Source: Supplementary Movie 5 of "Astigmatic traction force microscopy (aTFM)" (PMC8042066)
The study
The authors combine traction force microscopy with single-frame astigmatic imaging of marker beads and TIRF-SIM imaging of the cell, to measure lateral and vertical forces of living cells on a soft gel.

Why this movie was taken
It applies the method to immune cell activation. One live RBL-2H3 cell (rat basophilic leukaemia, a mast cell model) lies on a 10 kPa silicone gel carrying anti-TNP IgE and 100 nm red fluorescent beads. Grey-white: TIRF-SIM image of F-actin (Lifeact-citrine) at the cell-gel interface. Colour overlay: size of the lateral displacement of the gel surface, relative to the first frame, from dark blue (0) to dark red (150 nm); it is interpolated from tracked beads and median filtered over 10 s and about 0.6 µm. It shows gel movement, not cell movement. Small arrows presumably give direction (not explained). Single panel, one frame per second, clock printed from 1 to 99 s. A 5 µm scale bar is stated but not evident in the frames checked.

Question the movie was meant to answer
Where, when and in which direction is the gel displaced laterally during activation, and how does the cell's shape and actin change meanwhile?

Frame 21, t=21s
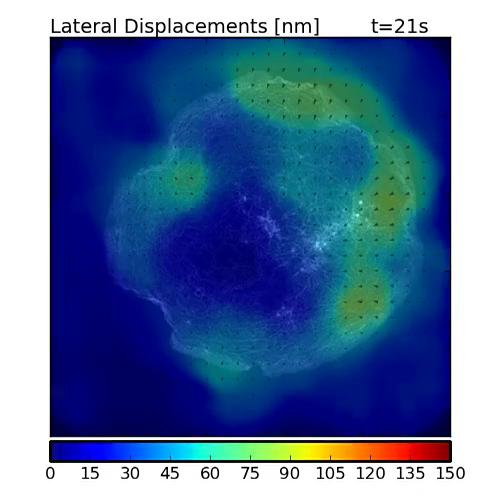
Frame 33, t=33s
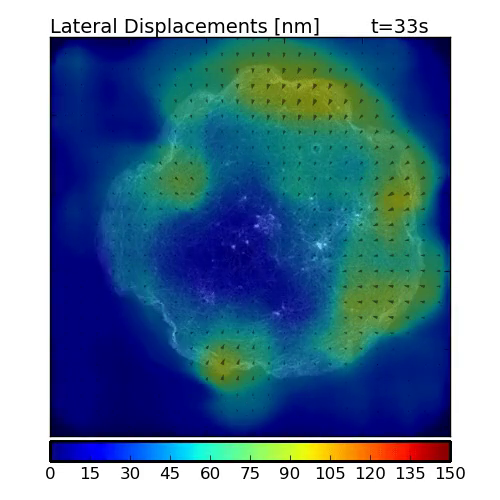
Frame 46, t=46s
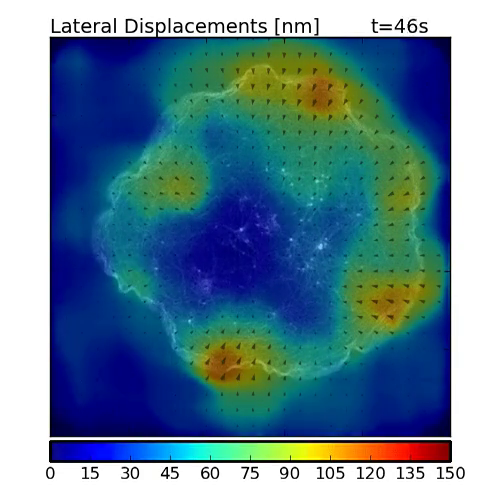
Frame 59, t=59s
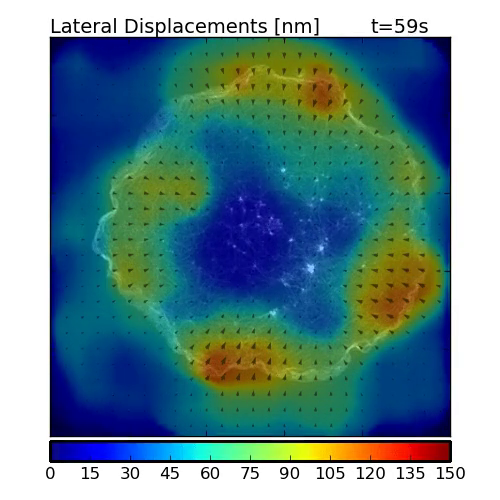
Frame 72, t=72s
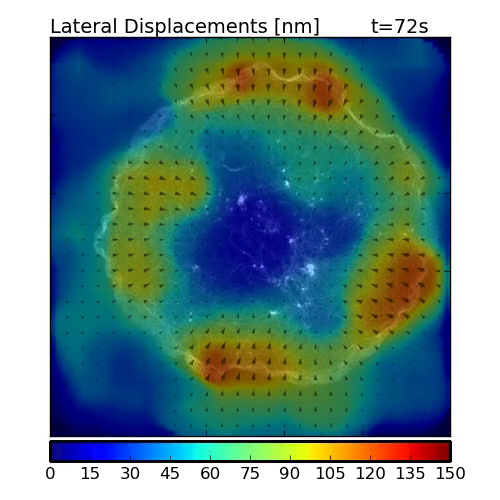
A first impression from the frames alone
Inward pull grows and is held while the cortical actin belt behind the rim thins to less than half. Seen: gel displacement rises from under 10 nm to above 100 nm in several sectors, while the filament belt behind the rim loses most of its Lifeact signal and a thin wavy marginal band sharpens. Rim and centre dim less, which argues against uniform bleaching. Established: FcεRI activation is followed by cortical actin disassembly, and myosin II can rise as actin falls in RBL cells. Inference: force per remaining filament must rise, or the load path moves from a distributed cortex to a marginal bundle. It could also move to actin above the TIRF layer.

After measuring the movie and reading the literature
Mast cell's grip grows as actin thins
In the one cell filmed, a spreading mast-type cell pulled its soft gel inward ever harder over 99 seconds while the actin signal just behind its edge fell to roughly a third to a half; where that actin went, and whether each filament carries more force, cannot be told from these movies.

A mast-type cell on an antibody-coated gel spreads, pulls the gel inward and rebuilds its actin. What is untested comes first: there is one cell (1 of 1), no unstimulated RBL control, no raw grey, no deeper section, no myosin label and no relaxed-gel reference. The only mechanical test possible here came out against the proposed link: across 12 sectors, those losing more actin do not pull harder (rho 0.03, p 0.91, low power).

The observation itself is real. Separating the overlay of Movie 5 from the grey actin image reproduces the paper's area growth (1.38-fold against about 1.39). The belt 1.8-4.5 um inside the edge falls to about 0.35, in 12 of 12 sectors, and to 0.39 (median) or 0.49 (mean) in a mask fixed in the lab frame. Integrated shear rises from 1.7 to 62 nN and is still growing, so 'held' is loose.

How the actin is lost is less clear. Movie 6, the same cell, wanders in brightness relative to Movie 5 by 1.04 to 1.88, so absolute levels are unreliable. Ratios within a frame agree: belt to outer band falls to about 0.6, belt to centre from 2 to under 0.5. The belt's share of signal halves, 39.5% to 18.4%. Uniform bleaching cannot do this, and spreading alone would give 0.72. But three results limit a story of transfer to the edge: the outer 1.8 um loses share overall (31.8% to 27.7%), the outermost band brightens in only 8 of 12 sectors, and part of the centre's gain is its larger area. I therefore claim remodelling of a broad peripheral zone into a narrow line with interior clusters, and leave transfer, turnover or exit from the TIRF layer open.

'Force per remaining filament must rise' is not shown. Displacement counts from frame 1 of a cell already spread, Lifeact grey is not a filament count, and traction reflects whole-cell balance. Rim and belt cannot be separated at 0.3 beads per um2.

The paper reports growing displacement and changing actin architecture, and Fig. 3a,b visibly contain the fading belt, but I found no measurement of it or plot of actin against force. The nearest study I opened, PMC6405992, already reports cortical actin disassembly and myosin II inversely related to F-actin in RBL contacts, with myosin minimal during spreading. What is left is a modest pairing with traction in one cell.

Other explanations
1. FORCE PER REMAINING FILAMENT RISES, about 15%. FOR: belt falls while integrated shear rises throughout. AGAINST: two monotonic curves always anti-correlate (the r of -0.99 in a check also used a wrongly oriented shear map); half the belt loss is over at 18 s, half the shear only at 29 s; sector belt loss does not predict displacement (rho 0.34, p 0.29) or shear (rho 0.03, p 0.91; n = 12, low power).
2. ACTIN LEAVES THE TIRF LAYER, about 15%. FOR: Movie 6 shows the gel surface rising under the cell, so geometry changes. AGAINST: no direct evidence; no deeper section exists. Not excluded.
3. BLEACHING as main cause, under 5%. AGAINST: belt share halves within frames, and centre and outermost band rise. FOR a minor part: HeLa loses 3-36% by region.
4. DISPLAY RESCALING: real for absolute levels, but cannot make the within-frame ratios, which agree in two movies.
5. DILUTION BY SPREADING, contributory: area x1.38 gives 0.72 for a conserved layer; the belt falls to about 0.35 or 0.39-0.49 in the lab frame.
6. MOVING-EDGE BELT: partly. The lab-frame patch also falls, but ends deeper in the cell (3.1 to 5.2 um from the edge), so the interior replacing the lamella contributes.

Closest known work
NEAREST, opened in part: PMC6405992 (Colin-York 2019, same group). SAME: RBL activation with spreading, rapid cortical F-actin disassembly, similar F-actin dynamics on 10 kPa gels, and myosin II that increases as the contact matures and 'negatively correlated with the intensity of F-actin' (Fig. 3i there). DIFFERS: no traction in the passages read; actin loss is central, over minutes; myosin minimal during spreading and disassembly. LEFT AS NEW: only the pairing of measured traction growth with belt thinning behind the rim, within 99 s, in one cell.
PMC8041833, opened in part: RBL cells on 10 kPa IgE gel, radial spreading with general contraction and shear; actin compared with force by visual inspection.
PMC8042066: the source, opened.
Abstract or title only, not opened: PMC9954420 (GEF-H1, RhoA and focal adhesions in mast cell spreading); PMC6599028 (peripheral myosin II-driven forces at the immune synapse); PMC8586027 (myosin penetration sets cortex tension).

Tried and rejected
Shear orientation in a check (left-right flip) was wrong; a check tested all eight and used the transposed one. Sector shear values, r -0.99 and increment r -0.62 from a check are discarded. First crop included the colour bar; replaced in a check. First Movie 6 alignment (r 0.23) replaced by a fitted affine one (r 0.99 on frame 1). Net actin loss or conservation from absolute grey: rejected because of rescaling. Sector link between belt loss and force: none found, n = 12. Net transfer to the rim: not supported, outer 1.8 um share falls. HeLa as a clean bleaching standard: rejected, saturated and uneven. Belt/outer ratio is lowest near 80 s and rises slightly at the end (0.49 to 0.59), so that ratio is not monotonic.

